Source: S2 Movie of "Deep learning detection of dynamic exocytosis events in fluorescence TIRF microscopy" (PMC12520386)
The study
The authors adapt a neural network, ExoDeepFinder, to find exocytosis events (vesicles fusing with the plasma membrane) in live-cell TIRF movies, and compare it with two existing programs, ExoJ and ADAE GUI, and with manual annotation by an expert.

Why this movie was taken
It shows the marks of all methods on one untreated human RPE-1 cell expressing VAMP7-pHluorin, a lysosomal exocytosis reporter. pHluorin is quenched in the acidic vesicle lumen and fluoresces at neutral pH, after the vesicle opens to the outside. TIRF images only the zone near the coverslip. Single grey panel with coloured marks: green circle, manual annotation (ground truth); magenta square, ExoDeepFinder; cyan square, ExoJ; yellow square, ADAE GUI. Each mark appears 3 frames before its event and stays 3 frames after. Methods were compared only from frame 20 to 981. 1001 frames; the printed clock runs 00:00 to 16:40 (about 1 s per frame), although the paper gives about 0.3 s per frame and 5-6 min for its movies in general. Scale bar 5 µm.

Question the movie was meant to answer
Where and when do exocytosis events occur in this cell, and how do the marks of the three methods compare with the manual annotation?

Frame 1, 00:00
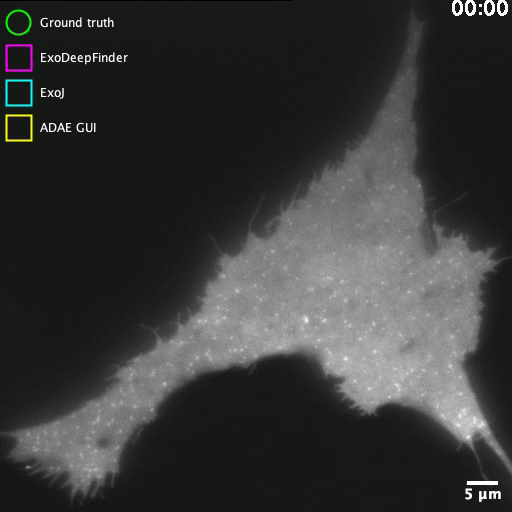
This RPE-1 cell carries VAMP7, a SNARE on late endosomes and lysosomes, tagged with pHluorin on the luminal side. Proton pumping keeps the lumen acidic and the tag quenched, so most lysosomes should be dark here even when docked. In other work, VAMP7 pairs with plasma membrane SNAREs such as SNAP23 and syntaxins to drive fusion (PMC9244844). When a pore opens, protons escape, pHluorin lights up within the vesicle, and VAMP7 then spreads by diffusion into the surrounding membrane. Fusion should therefore appear as a sudden flash that fades as a spreading halo, and the experiment asks where and when this happens and which programs recognise it.

The cell already holds much VAMP7 on its surface: its ventral membrane glows evenly, out to thin filopodia or retraction fibres. It is well spread and drawn into several extensions, with smooth concave edges between them that suggest contractile tension between adhesions. Many small puncta stud the membrane, crowded in the lower-left extension and near the base of the lower-right tail. They are probably VAMP7 clustered in endocytic pits or non-acidic endosomes, though one frame cannot exclude a fresh fusion, even at the brightest central spot. No event is marked in this first frame.

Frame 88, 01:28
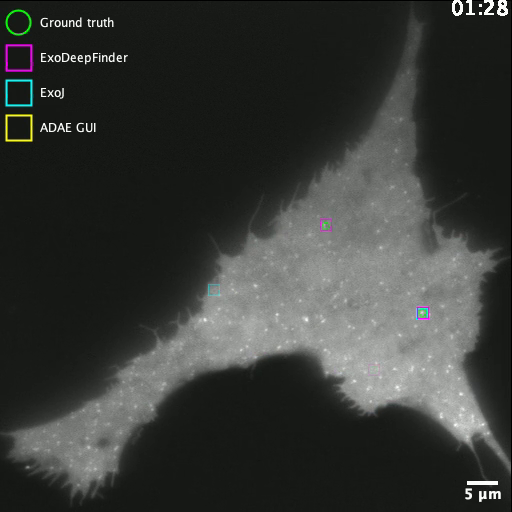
Lysosomes are now fusing all over the ventral membrane, singly or a few within seconds of each other: the expert has marked about 45 fusions by 01:28, without a single hot spot. They lie in the upper body, along the concave lower edge, in the left arm and in the lower-right lobe. Now the right body holds a bright flash, probably deacidified VAMP7-pHluorin before it disperses, marked by the expert, ExoDeepFinder and ExoJ. A weaker site in the upper body is marked only by the expert and ExoDeepFinder, while ExoJ alone marks the left margin. ADAE GUI joined at a bright spot near the left margin at 00:28, but marks nothing here.

The brightest central spot has persisted throughout, so it is not a brief full fusion; a stable endosome or membrane cluster fits better. The cell keeps its shape. Its mean glow is also level, but the display appears to be evened out against bleaching, so it cannot show how much VAMP7 the fusions add to the surface pool. A small dark patch has appeared mid-cell, perhaps membrane lifted locally from the coverslip.

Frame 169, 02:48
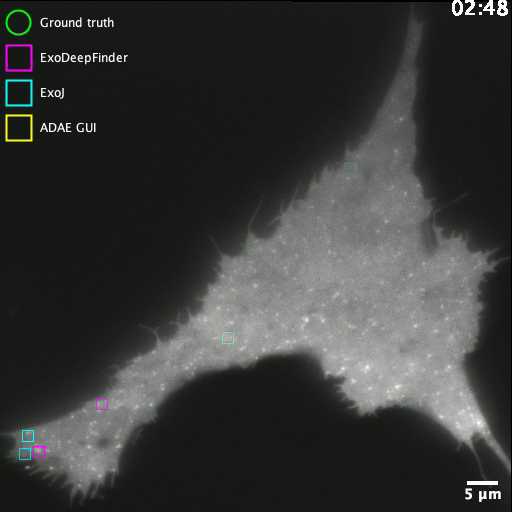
Lysosomes keep fusing throughout the ventral membrane, but the pace is uneven. Around 01:54 the expert marks about eight sites within seconds of each other, from the upper body to the lower-right lobe; other moments show only one or two. Such widely scattered sites could simply be independent fusions coinciding by chance.

The right-body flash from 01:28 is gone by 01:40, which fits VAMP7 dispersing from an open vesicle, though endocytosis or reacidification could also dim it. At 02:08 another flash appears about 4-5 µm away, so it is a separate fusion. The cell outline barely changes while fusion continues, so secretion goes on without visible remodelling of the cell.

By 02:48 marks gather in the left arm, but they come from the programs alone, with no expert circle. ExoJ marks two sites at the arm's tip, as it did nearby earlier, perhaps reacting to flickering or moving puncta. Nearer the body, ExoJ and ExoDeepFinder mark a brief bright spot that the expert does not. ExoDeepFinder shares many expert sites but misses some dim ones. ADAE GUI is sparing, yet joins two bright flashes at about 02:36-02:38, one in the right body and one where the left arm begins.

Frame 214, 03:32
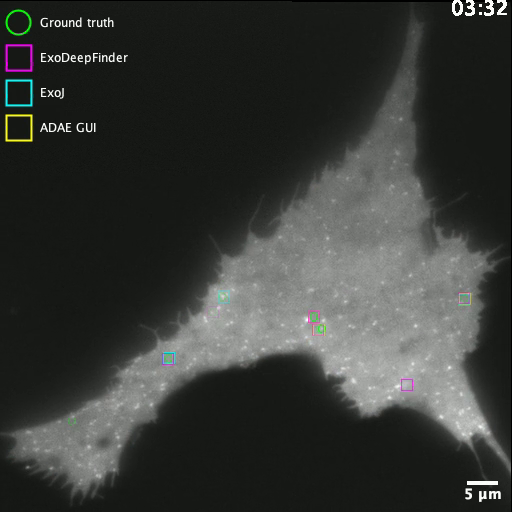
Lysosomes are still fusing across the whole ventral membrane, but some fusions now cluster. Between 03:18 and 03:34 the expert marks five within about 5 µm, from the concave edge up to the persistent central spot. On the left shoulder, marks recur within about 1 µm at 03:18, 03:26 and 03:32. This weakens my early "no hot spot" remark. Microtubules may be delivering lysosomes to these regions, or docked vesicles may share local SNARE and tether supply; one vesicle reopening, or chance, could also explain the shoulder repeats.

The flash in the central body at 03:10 has faded by 03:18, and the one at the concave edge at 03:18 has dimmed by 03:26, as expected if VAMP7 disperses. The central spot outlasts its new neighbours, so it remains a separate, stable structure.

ADAE GUI now joins at several sites, including the 03:18 flash and a very bright fusion opening at the right margin by 03:34. ExoDeepFinder alone marks the lower-right lobe at 03:32, while the expert alone marks a dim left-arm site; ExoJ still marks the arm's tip alone.

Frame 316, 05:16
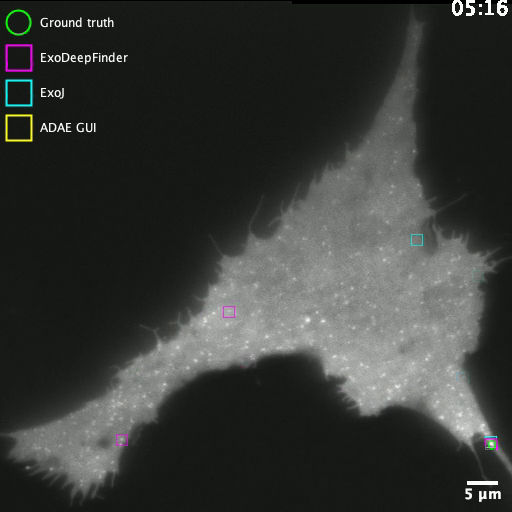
Fusion continues across the ventral membrane, and its focus keeps moving. The cluster beside the persistent central spot falls quieter, with one further expert-marked fusion about 2 µm away at 04:13, so release there may recur slowly rather than stop. Where the left arm joins the body, marks fall within about 1 µm at 03:50 and 04:08, but only the first carries an expert circle; the programs alone support the second, so a repeat fusion is uncertain.

At 05:16 VAMP7 flashes at the base of the lower-right tail, where the expert, ExoDeepFinder and ExoJ agree. Lysosomes can therefore reach and fuse near a narrow extension, probably along microtubules. The right-lobe flash marked at 04:58 has faded by now, again consistent with VAMP7 dispersal.

ExoDeepFinder alone marks the left shoulder and left arm, and ExoJ alone a site beside the right-hand notch; these may be false positives or dim fusions the expert missed. The cell's outline stays stable.

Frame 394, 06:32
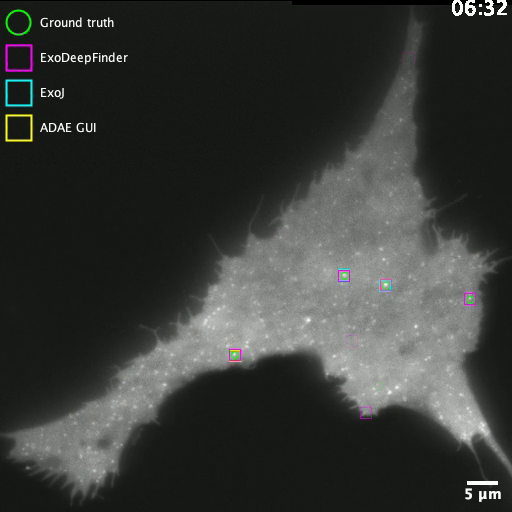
Lysosomes keep fusing in irregular runs. Each mark lasts about seven frames, so the seven or so expert sites around 05:40 opened nearly together, whereas at 05:54 I see no clear expert mark. Three of the 05:40 sites lie within about 6 µm in the mid-upper body, all bearing expert circles, two of them dim.

By 06:32 VAMP7 flashes again about 1.5 µm from the brightest of these, with others to its right, at the right margin and along the concave edge. That spacing suggests a different vesicle in a shared supply area, perhaps one served by the same microtubules, though chance remains possible. The tail-base flash has lost only about half its brightness by 05:28, a slower release than most, and another follows about 5 µm toward the body at 05:40, so fusion recurs there too.

ExoDeepFinder finds all four clear expert sites at 06:32; ExoJ joins at the two central ones and ADAE GUI at the concave edge. The persistent central spot remains about as bright as before, but has lost its small neighbour, perhaps through endosome turnover.

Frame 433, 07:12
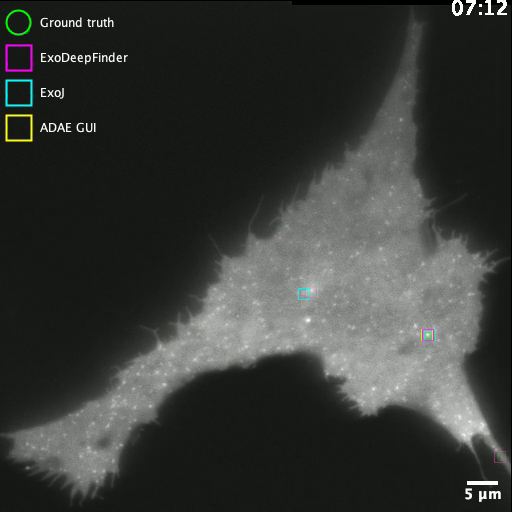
Lysosome fusion pauses briefly and then resumes in changing places: no marks show at 06:40, but by 06:46 fusions gather along the right lobe, and by 07:06 several lie across the mid-body. Without stimulation, such lulls and runs probably reflect chance arrival and priming of docked vesicles rather than a shared signal.

Beside the persistent central spot, the expert marks fusions within about 0.5 µm of each other at 06:52 and 07:06, so release recurs there. New lysosomes using a local docking site, or one vesicle reopening, could explain this. The tail base also collects marks about 1-3 µm apart from 06:46 to 07:06, with clear expert support at 06:52, strengthening the case for recurrent fusion there.

At 07:12 all four sources agree on a right-body fusion. In the central body, VAMP7 forms a soft-edged bright patch: it is the remainder of a fusion that the expert marked as a compact flash about four seconds earlier, now dimmer and wider, as expected if VAMP7 spreads from an open vesicle. ExoJ sets a second mark about 1 µm aside. Cell shape remains steady.

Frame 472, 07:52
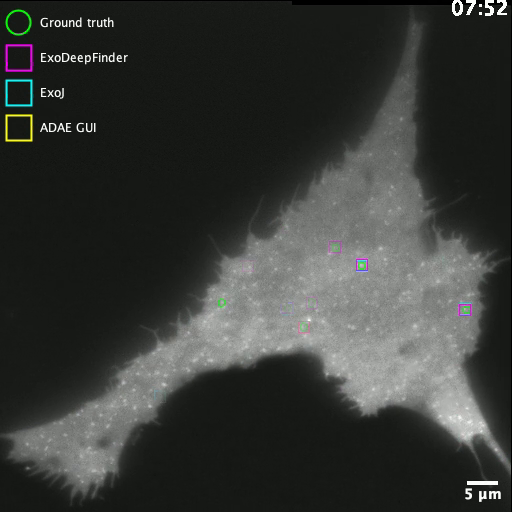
Lysosomes go on fusing without a sustained pause, and the fusions recur in some places. Just beside the persistent central spot, VAMP7 flashes brightly at 07:24, about 2 µm away, and is gone by 07:32. On its other side, fusions at 07:18 and 07:52 fall within about 0.5 µm of each other, both with expert support, and they coincide with the two marked there at 06:52 and 07:06. Four uses of one spot in a minute of clock time strengthen the case for a local docking or supply site, although one vesicle reopening is still possible. The tail base likewise gathers three marked sites at 07:44, two of them clear expert fusions about 3 µm apart.

In the mid-upper body, VAMP7 is a compact bright patch at 07:38 and a broad, faint haze at 07:44. This is the best sign so far of VAMP7 diffusing into the surrounding membrane, rather than simply being reacidified in place.

ADAE GUI joins the expert and ExoDeepFinder at the bright 07:24 flash. At 07:52 ExoDeepFinder and ExoJ share the expert's upper-body and right-margin sites, while the left-shoulder site has only an expert mark.

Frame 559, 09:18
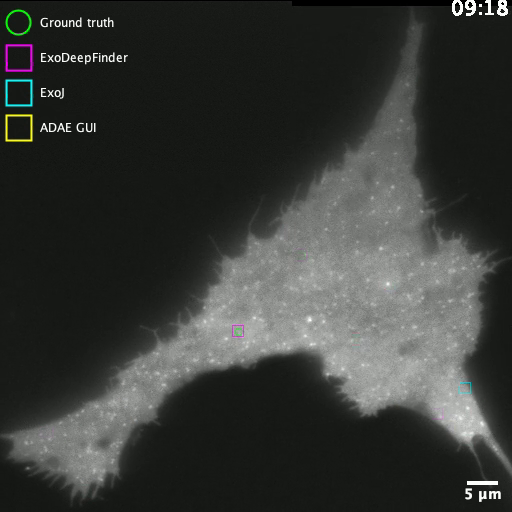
Lysosome fusion runs high and then thins out. At 08:06 the expert marks fusions along the upper-left margin, above the persistent central spot and in the left arm, while marks also gather at the tail base. By 09:04 only one ExoDeepFinder site shows, with no clear expert circle. This again looks like chance emptying and refilling of docked vesicles.

The tail base gains another marked fusion at 08:48, and sites about 2-5 µm from the persistent spot are used at 08:06 and 08:34, supporting recurrent local supply over one reopening vesicle. That spot itself stays bright throughout.

At 09:12 a strong fusion opens in the right-central body, where the expert and all three programs agree. By 09:18 its marks have gone but VAMP7 is still a bright, compact point, so release here is slower than in most flashes, perhaps because a narrow pore holds VAMP7 back. The expert and ExoDeepFinder agree on a dim site where the left arm joins the body; ExoJ alone marks above the tail base.

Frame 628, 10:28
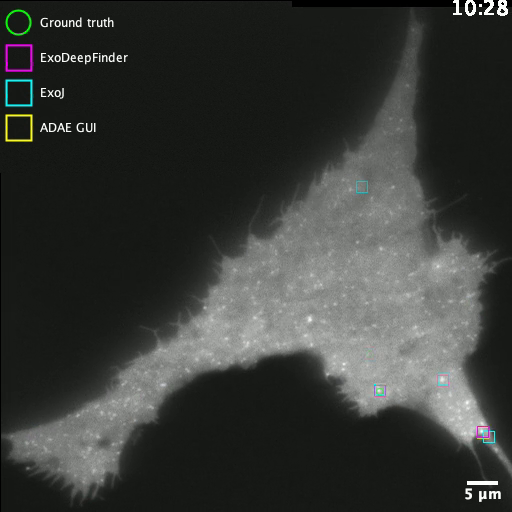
Lysosome fusion passes through a lull and then a run. At 09:52 only faint marks show, one of them an expert circle just appearing at the tail base, but by 10:16 about half a dozen fusions are scattered from the upper margin to the left arm, several with clear expert circles, again consistent with chance priming of docked vesicles. In the lower-right lobe, expert-supported fusions at 10:16 and 10:28 lie about 1 µm apart, so a shared docking area or one reopening vesicle is possible. An expert-marked site at 10:04, about 1.5 µm from the persistent spot, falls on the spot already used several times since 06:52, so that site is still active.

The right-central fusion of 09:12 dims by 09:30 and is lost by about 09:48, a slow decay that favours delayed VAMP7 escape over a stable endosome. At 10:20 a very bright fusion opens near the right-hand notch, marked by the expert, ExoDeepFinder and ExoJ; by 10:28 a haze surrounds its fading bright point, as expected if VAMP7 spreads into the membrane. ExoDeepFinder alone had marked almost this site at 09:52.

At the tail base, the three programs converge on a bright spot without a clear expert circle.

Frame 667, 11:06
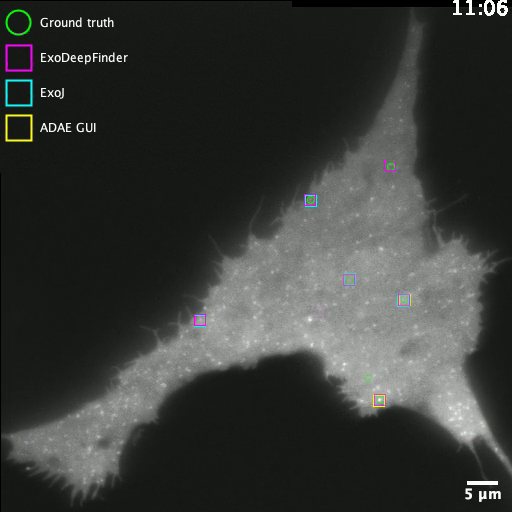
Lysosome fusion stays busy through this interval, with no lull at the moments seen, and now favours the upper-left margin. A bright flash there at 10:40, marked by all three programs but without an expert circle, and an expert-marked fusion at 11:00 lie about 1.5 µm apart; another, expert-supported pair nearer the top, at 10:52 and 11:06, lies about 2 µm apart. The 10:40 flash looks like a real fusion that the expert passed over. That spacing fits neighbouring vesicles sharing docking or microtubule supply, though chance is possible at this rate. The lower-right lobe behaves similarly: by 11:06 VAMP7 flashes about 1.5 µm from the 10:28 site, after another bright fusion deeper in the lobe at 10:46, so one reopening vesicle is less likely there.

Two bright central-body flashes, at 10:52 and 11:00, lie nearly 10 µm apart and each is gone by the next moment seen. The haze near the right-hand notch also fades, supporting VAMP7 dispersal, while the persistent spot remains.

At 11:06 all four sources agree in the right-central body; the expert alone marks a dim lobe site.

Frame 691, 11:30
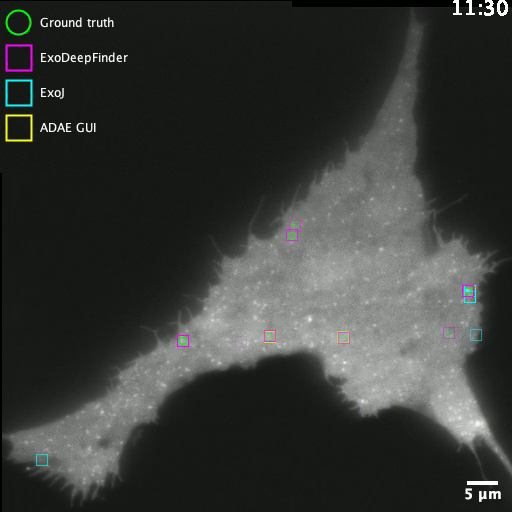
Lysosome fusion stays brisk, with local runs in the central body and along the upper-left margin. After a bright central VAMP7 flash at 11:14, two more fusion sites 2-3 µm apart are marked about 4-6 µm away by 11:18. The right-hand site of this pair is brightest at 11:22, as the other fades. By 11:30 these points are gone and a faint haze covers the area, which fits VAMP7 from several vesicles spreading in the membrane.

At the upper-left margin, expert-supported marks at 11:18 and 11:26 lie within about 1 µm, and another about 1.5 µm away joins by 11:30, suggesting shared docking, perhaps with one vesicle reopening. Reopening also returns as a possibility in the lower-right lobe, where the programs mark within about 0.5 µm of the 11:06 flash at 11:14, without a clear expert circle.

At 11:30 the expert, ExoDeepFinder and ExoJ agree on a bright right-margin flash; ADAE GUI joins along the lower body, while ExoJ alone marks the left-arm tip.

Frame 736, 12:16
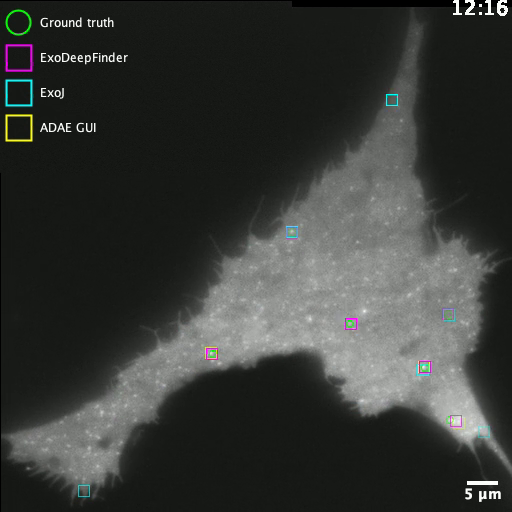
Lysosome fusion continues in irregular runs, busiest around 11:52 and 12:16, and some sites in the right body are used more than once. At one site, expert-supported marks at 11:30 and 11:52 nearly coincide. Another, about 5-6 µm away, is marked at 11:52 and 12:00, too far apart to be one lingering mark. Such tight repeats fit one vesicle reopening better than scattered neighbours, though a second lysosome at the same docking site is possible. The upper-left margin is also used again, within about 1 µm of its 11:30 sites.

VAMP7 does not always disperse quickly. Three bright flashes at 11:52 have faded by 12:00, but the central-body site marked at 12:08 is still a compact bright point at 12:16, after its mark has gone; a narrow pore or slow VAMP7 escape could explain this. The persistent spot, about 9 µm away, looks dimmer.

At 12:16 all four sources appear to agree on a lower-right-lobe flash, and the tail base regains an expert circle. ExoJ alone marks the upper extension and left-arm tip.

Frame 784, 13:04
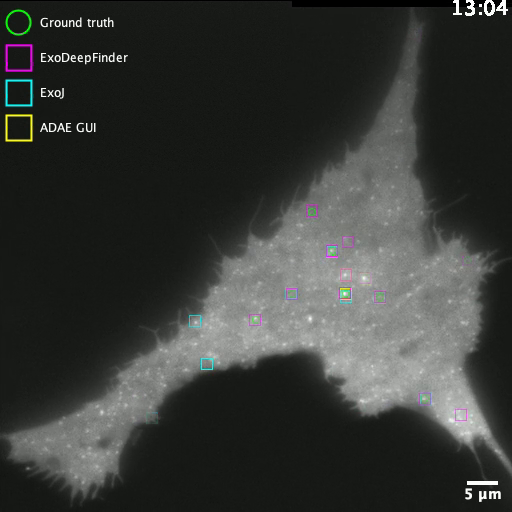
Lysosome fusion nearly stops and then surges: at 12:56 only program marks show, without a clear expert circle, but around 13:04 about eight expert-marked sites appear, mostly in the central and upper body. Three bright VAMP7 points there, absent at 12:56, light up within about four seconds and lie about 3 µm apart. The expert circles two of them; the third flashes just as strongly but carries only an ExoDeepFinder mark, so it is probably a real fusion the expert missed. Such close timing could reflect a shared microtubule supply or a brief local signal, for example calcium, but neither is shown and chance remains possible.

The compact point marked at 12:08 stays bright through 12:32, then dims and is gone by 13:04. This slow decay supports delayed VAMP7 escape, though slow reacidification would also fit. The persistent spot is bright again, so its dimming was only temporary.

Sites are reused: an expert-supported fusion at 12:40 lies about 0.7 µm from the 12:16 lobe flash, and the upper-left margin fuses again at 12:24 and 12:48, each within 2 µm. ExoJ alone marks two sites near the left-arm junction.

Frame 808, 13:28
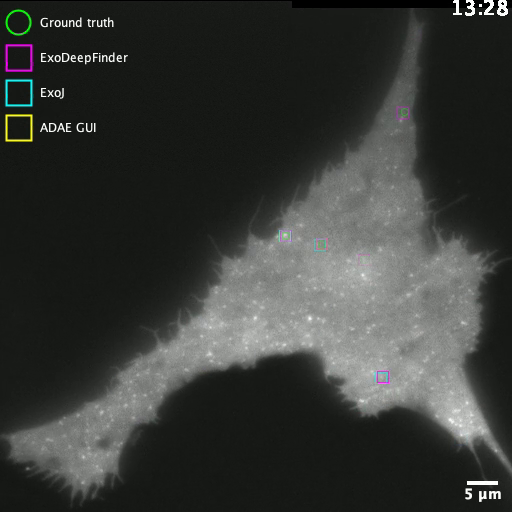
The surge at 13:04 gives way to steadier fusion, while the central body fuses again almost at once. Its three bright points are gone by 13:08 and leave a faint haze, as expected if VAMP7 spreads from open vesicles. A new flash at 13:12 lies about 1 µm from one of those points, and by 13:16 VAMP7 is bright at a marked neighbour about 2 µm away, within about 0.5 µm of another. A shared docking area is plausible, though the tighter repeat could be one vesicle reopening.

That second point outlasts its mark and is still compact, though dimmer, at 13:28. This is another slow release, perhaps through a narrow pore that holds VAMP7 back. An expert-supported site about 2 µm from the persistent spot adds to recurrence there.

Lysosomes also reach the narrow upper extension, where the expert and ExoDeepFinder agree at 13:28. At the upper-left margin ExoJ joins them on a bright flash, while ExoDeepFinder and ExoJ mark the lower lobe without a clear expert circle.

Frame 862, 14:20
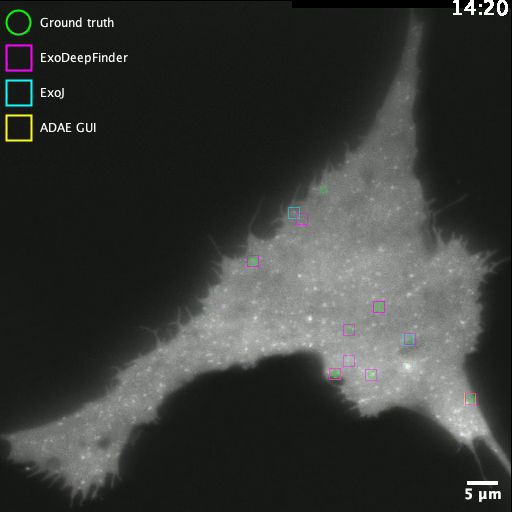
Lysosome fusion surges again by 14:20, with about six expert-supported sites within roughly 12 µm in the lower-right body and others at the upper-left margin and tail base. Only one shows a strong VAMP7 flash, in the lower-right body, absent at 14:12. Marks lead fusion by three frames, so dim sites may not have opened yet. A shared microtubule supply could explain the grouping, though chance remains possible.

This region had fused before: two flashes about 5 µm apart at 13:36 were gone by 13:44, and new sites now lie 2-4 µm from them, suggesting different vesicles. The concave edge is reused more tightly, with expert-supported fusions at 13:36 and 14:04 within about 1 µm.

The slow central point is lost by 13:36 and its surrounding haze fades, as expected if VAMP7 finally disperses. Another fusion reaches the upper extension at 14:12, where ADAE GUI joins in. ExoDeepFinder covers most expert sites at 14:20, missing one on the upper margin.

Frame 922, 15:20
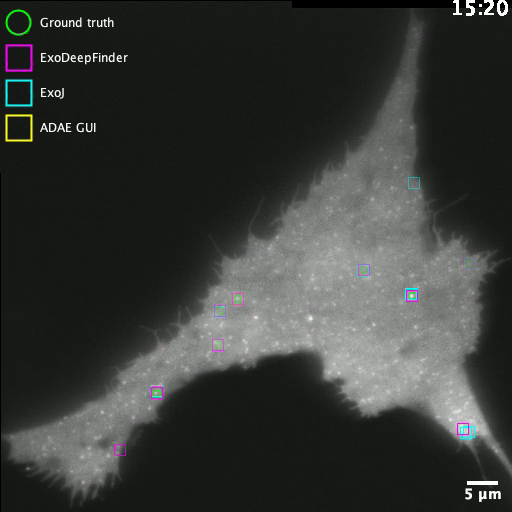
Lysosome fusion drops from the 14:20 run to a lull at 15:12, when I see no clear expert circle, then surges within eight seconds. By 15:20 expert marks shift mainly to the left shoulder and arm, plus a strong VAMP7 flash in the right-central body that ExoDeepFinder and ExoJ also mark. This again fits chance priming of docked vesicles, though local supply may steer where fusions fall.

At the left shoulder, two of the 15:20 sites lie about 1.5-2 µm either side of an expert-supported 14:52 site, favouring different vesicles sharing a supply. The 14:20 flash has dispersed by 14:32, and another fusion is marked about 1.5 µm away at 14:40. The concave edge is also reused at 15:00.

An unmarked bright point, seen at 14:52 and again at 15:12 and 15:20, is probably a moving endosome or slow VAMP7 release. The persistent spot remains. At the tail base, ExoDeepFinder and ExoJ mark neighbouring sites without a clear expert circle.

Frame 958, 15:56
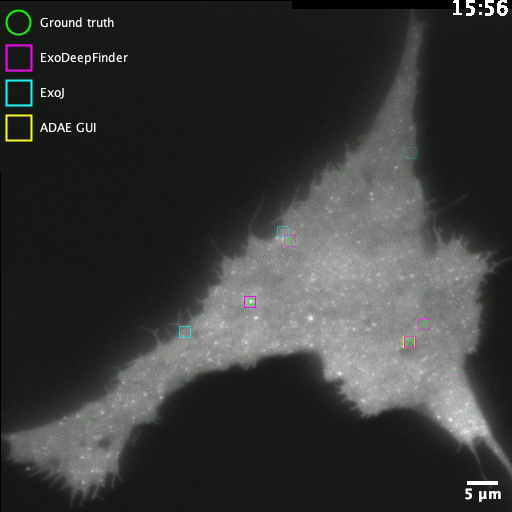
The lysosomes keep fusing without a lull at the moments seen, and VAMP7 disperses clearly here. The compact right-central flash of 15:20 becomes a haze roughly 3 µm across at 15:28, lingers at 15:32 and is lost by 15:40, as expected if VAMP7 diffuses through the membrane after full opening.

Local supply again seems to group fusions: two expert-supported sites about 2.5 µm apart appear at 15:40, roughly 4 and 6 µm from the persistent spot. The left shoulder is marked at 15:52, then flashes about 1 µm away at 15:56, while the upper-left margin is reused within about 1 µm. At the tail base, an expert-supported fusion at 15:32 lies about 0.5 µm from the earlier program-only marks, so one reopening vesicle or a shared docking site is possible.

The unmarked left-central point stays put throughout, so my "moving endosome or slow release" now looks less likely than a stationary endosome or membrane cluster.

At 15:56 ADAE GUI joins the expert and ExoDeepFinder in the right body; ExoJ alone marks the left-arm junction.

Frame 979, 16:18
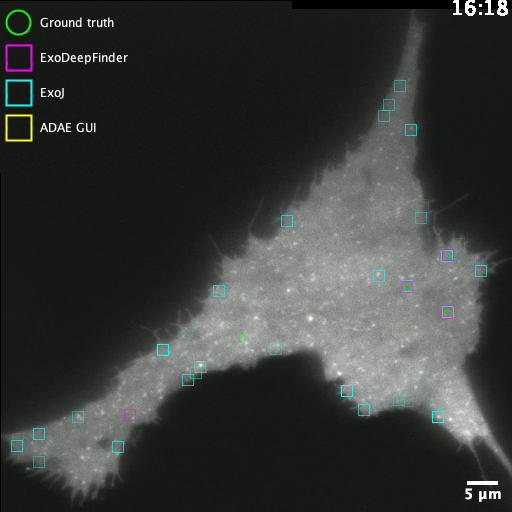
The lysosomes fuse in a busy but shifting run, mostly through the central and upper body. VAMP7 flashes at the upper-left margin at 16:00, then brightly in the central body at 16:04. By 16:08 that flash is gone and an expert-supported fusion lies about 3 µm away, so neighbouring vesicles probably share a docking or supply area.

Release speeds differ again. The right-central flash of 16:14 is lost by 16:18, as expected if VAMP7 disperses after full opening, whereas the 16:12 central-body point outlasts its mark, dimmer but still compact, perhaps behind a narrow pore.

At 16:18 the expert and ExoDeepFinder agree on three right-body sites, and VAMP7 is bright in the left arm, where the marks overlap. ExoJ alone marks about twenty others, mostly at the cell edge and few with a clear flash. I doubt that this is a real secretory surge; the nearby end of the compared frames may be misleading ExoJ.

